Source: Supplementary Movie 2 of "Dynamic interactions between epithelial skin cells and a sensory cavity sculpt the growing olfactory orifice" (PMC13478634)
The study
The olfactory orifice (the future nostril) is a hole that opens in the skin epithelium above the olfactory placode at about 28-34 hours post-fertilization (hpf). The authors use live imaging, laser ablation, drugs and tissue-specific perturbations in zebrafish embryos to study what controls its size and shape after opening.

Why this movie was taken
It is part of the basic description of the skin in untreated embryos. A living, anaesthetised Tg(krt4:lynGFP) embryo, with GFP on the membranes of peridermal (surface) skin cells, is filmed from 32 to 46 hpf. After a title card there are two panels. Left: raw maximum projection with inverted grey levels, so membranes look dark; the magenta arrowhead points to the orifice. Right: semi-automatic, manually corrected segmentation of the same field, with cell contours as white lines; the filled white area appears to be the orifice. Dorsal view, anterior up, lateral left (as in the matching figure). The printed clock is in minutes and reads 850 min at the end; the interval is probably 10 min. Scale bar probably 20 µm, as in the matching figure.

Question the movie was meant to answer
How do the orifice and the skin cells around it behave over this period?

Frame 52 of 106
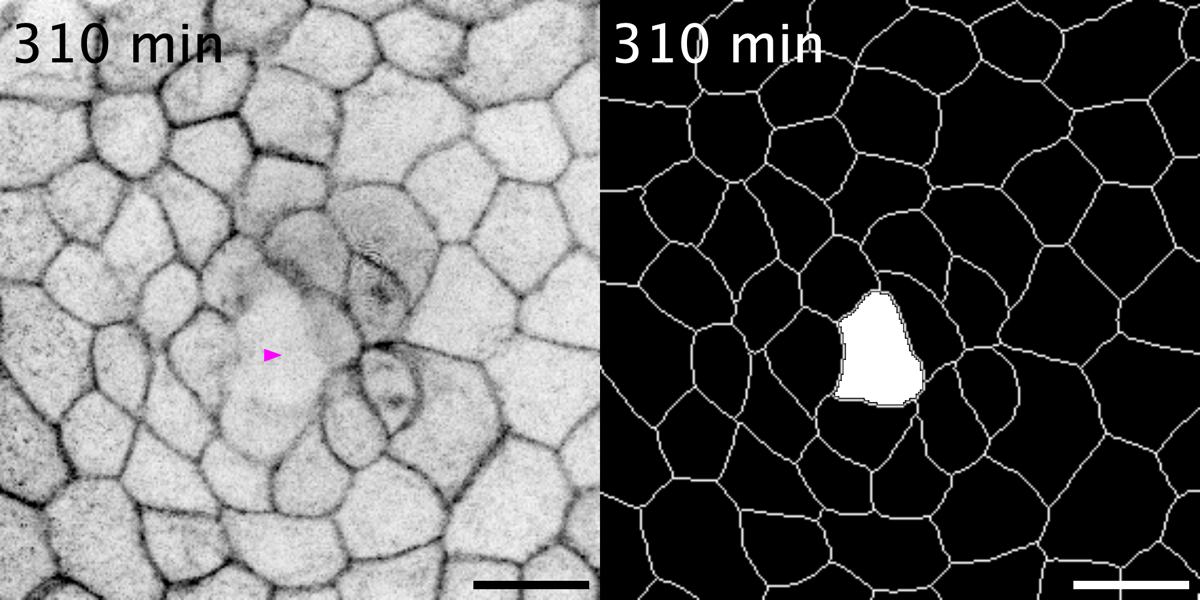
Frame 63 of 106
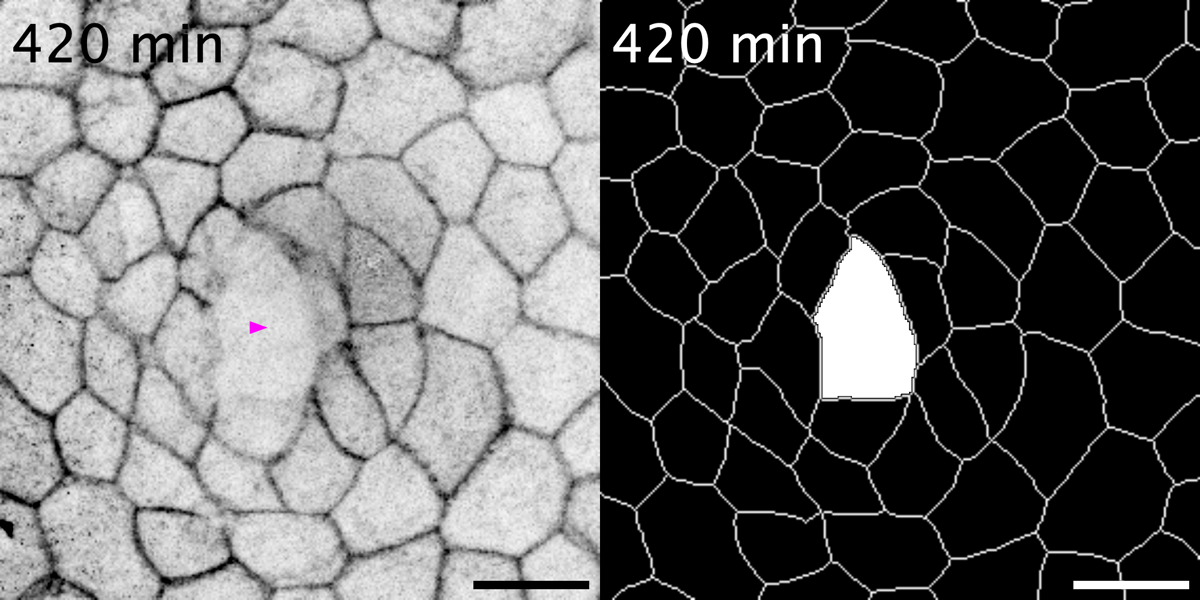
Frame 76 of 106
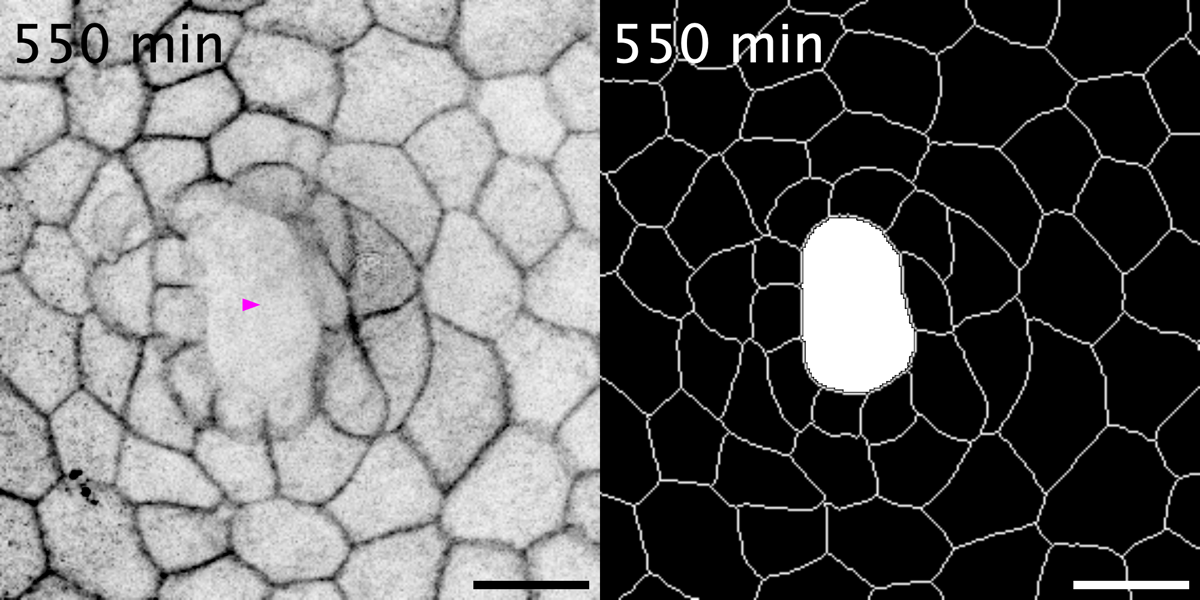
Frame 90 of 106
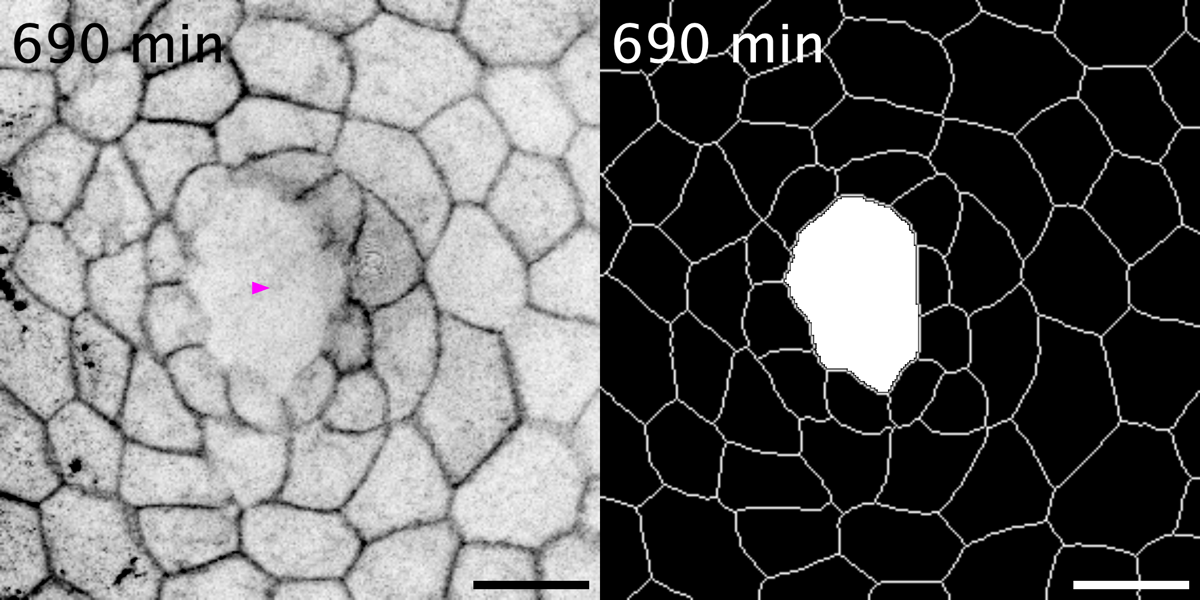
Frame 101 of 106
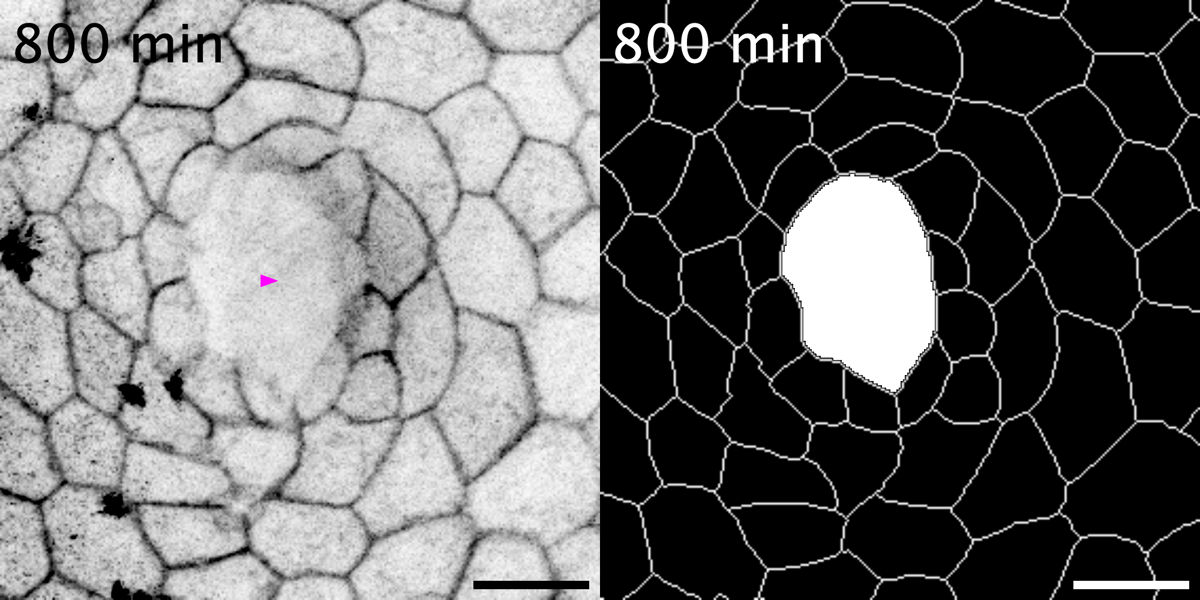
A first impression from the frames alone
Rim cells divide in a burst when the edge length carried by each cell is near its highest. Seen: five of about six rim cells divide between roughly 480 and 600 min, after hours with almost no rim division; the posterior event is the least certain. Treating the orifice as an ellipse with the measured axes, edge length per rim cell is about 7 µm at 0 min (about seven cells), about 12 µm at 420 min (six cells), about 8 µm at 550 min (ten cells) and about 11 µm at 850 min. The division wave therefore follows a rise in edge length per cell and resets it. Established: epithelial stretch can trigger rapid division, including through Piezo1. Inference: the rim may sense its own extension and add cells, so that the hole grows without tearing or thinning its border. Division would then be a response to opening, not its cause. A developmental clock or chance clustering in one embryo would look the same.

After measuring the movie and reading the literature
Nostril-rim skin cells divide in one burst
In one zebrafish embryo, five of the six skin cells around the opening nostril divided within about two hours, just after the hole's edge had lengthened quickly, but neither the length of edge a cell holds nor its size alone explains which cells divided.

The tests that could establish a cause cannot be run here: no second untreated skin movie, no cell-cycle marker and no tension or Piezo1 perturbation is supplied. Per-cell tests came out against both simple triggers, edge length and cell size.

What is seen: six skin cells surround the zebrafish nostril opening for most of the first eight hours of this movie, with no clear rim division. Then five of the six divide at about 490, 500, 510, 550 and 600 min; only a thin medial cell does not. One posteromedial daughter ends in the second row, leaving ten rim cells. Other visible skin is quiet in that window, although the same detector finds distant divisions earlier. The burst is real and local in this one embryo.

The first reader's edge-length curve holds. Edge per cell rises from about 6-7 µm to 12.8 µm at 480 min, falls to 8.8 µm at 560 min and returns to 11 µm. Perimeter growth had just sped up fivefold. The fall follows arithmetically from adding cells, so it is not evidence of regulation.

The proposed cause does less well cell by cell. The undivided cell had the longest edge, about 20 µm, and the largest recent gain. Two of five dividers held only about 5 µm. In favour, the five dividers went in the order of their edge gain, though this was noticed afterwards and the anterior/medial boundary is blurred. An early expansion at 8 µm/h provoked nothing, and no second wave followed later. Size fails too: 28 of 31 non-rim cells were as large as the smallest divider and were not seen to divide. What separates the groups is position. The best reading, an inference, is a rim-restricted cue acting on cells of similar cycle phase; a rim-wide tension signal or luck remain possible. Shared cycle phase with 60-90 min spread would give such clustering 9-31% of the time.

The source paper reports the main biology: divisions enriched near the rim and mostly tangential, rim number and border length over time, and the suggestion that new cells prevent excessive deformation or rupture. It shows skin divisions are dispensable for orifice growth, finds no effect of ring tension on their number, and leaves the trigger open. Its nine-embryo mean shows a gradual rise in rim number and no dip in border length. In one laser-damaged embryo a rim cell appears to have divided by 5 h while the hole was small. Movie 8 cannot decide. Stretch raising division transiently is known in Xenopus epithelium.

What is left is modest: per-cell timing from one embryo, testable in the authors' nine movies.

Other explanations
1. Rim extension triggers the timing, the first reader's view (about 27%). For: the burst follows the fastest perimeter growth; it is confined to the rim; the dividers' order follows their edge gain (5 of 5 in order, one tie; found after the fact). Against: the one non-divider had both the longest edge (19.6 µm) and the largest gain; two of five dividers held only about 5 µm; an early phase of growth at 8.0 µm/h gave no burst; edge per cell returned to 11 µm at 850 min without a second wave. In a laser-damaged embryo (Supplementary Fig. 2b'', b''', embryo 3) the coloured outlines appear to show a rim cell already divided by 5 h, when the orifice was under about 100 µm²; wounding confounds this.
2. Chance in one displayed embryo (about 20%). For: the nine-embryo mean of rim cell number rises gradually (5 to about 7 by about 10 h) and mean border length shows no dip. Against: p about 0.001 for uniform timing; unsynchronised bursts would also average out.
3. Cell size alone (under 5%): 28 of 31 large-enough non-rim cells stayed undivided.
4. Body-wide clock or segmentation artefact (under 3%): distant skin quiet; cleavages visible in raw frames.
The fall in edge per cell is arithmetic once n rises and is not independent evidence of a reset.

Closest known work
PMC13478634 (source, opened) is nearest: same cells, rim division enriched, border length measured, trigger left open. Left as new: the per-cell timing in one embryo and the mismatch between edge length and which cell divides.
PMC6381790 (passages opened): stretching Xenopus epithelium raises division from 3.2 to 6.5% of cells per h, falling to near unstretched levels after 40-60 min; a figure legend says dividing cells have large area, perimeter and relative effective pressure. Same: transient rise after extension. Differs: imposed stretch, intact sheet, no hole; and here large area did not suffice (28 of 31 large non-rim cells undivided).
PMC10530101 (opened, abstract passage only): states stretch promotes mitosis through Piezo1 and ERK. Differs: molecular study.
PMC12571905 (search result only): Piezo1 links stretch to division.
PMC10958491 (search result only): asynthetic fission in growing zebrafish skin, later stage. The drop in rim cell number under HUA suggests rim divisions need DNA synthesis (inference).
The original paper on stretch-triggered division, recalled from memory, was not in the open collection.

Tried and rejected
Cell size as sufficient trigger: tested and rejected, 28 of 31 non-rim cells were large enough and undivided. Edge length as per-cell predictor: not supported. Edge gain as predictor: orders the five dividers but fails on the sixth cell. Body-wide wave: rejected. Segmentation artefact: rejected. Movie 8 as low-edge control: uninformative. Automatic lineage of teardrop before 300 min: discarded, because the outline seems merged with a second-row neighbour. Not possible here: repeat in other control embryos, cell-cycle state, Piezo1 or tension perturbation, laser enlargement.

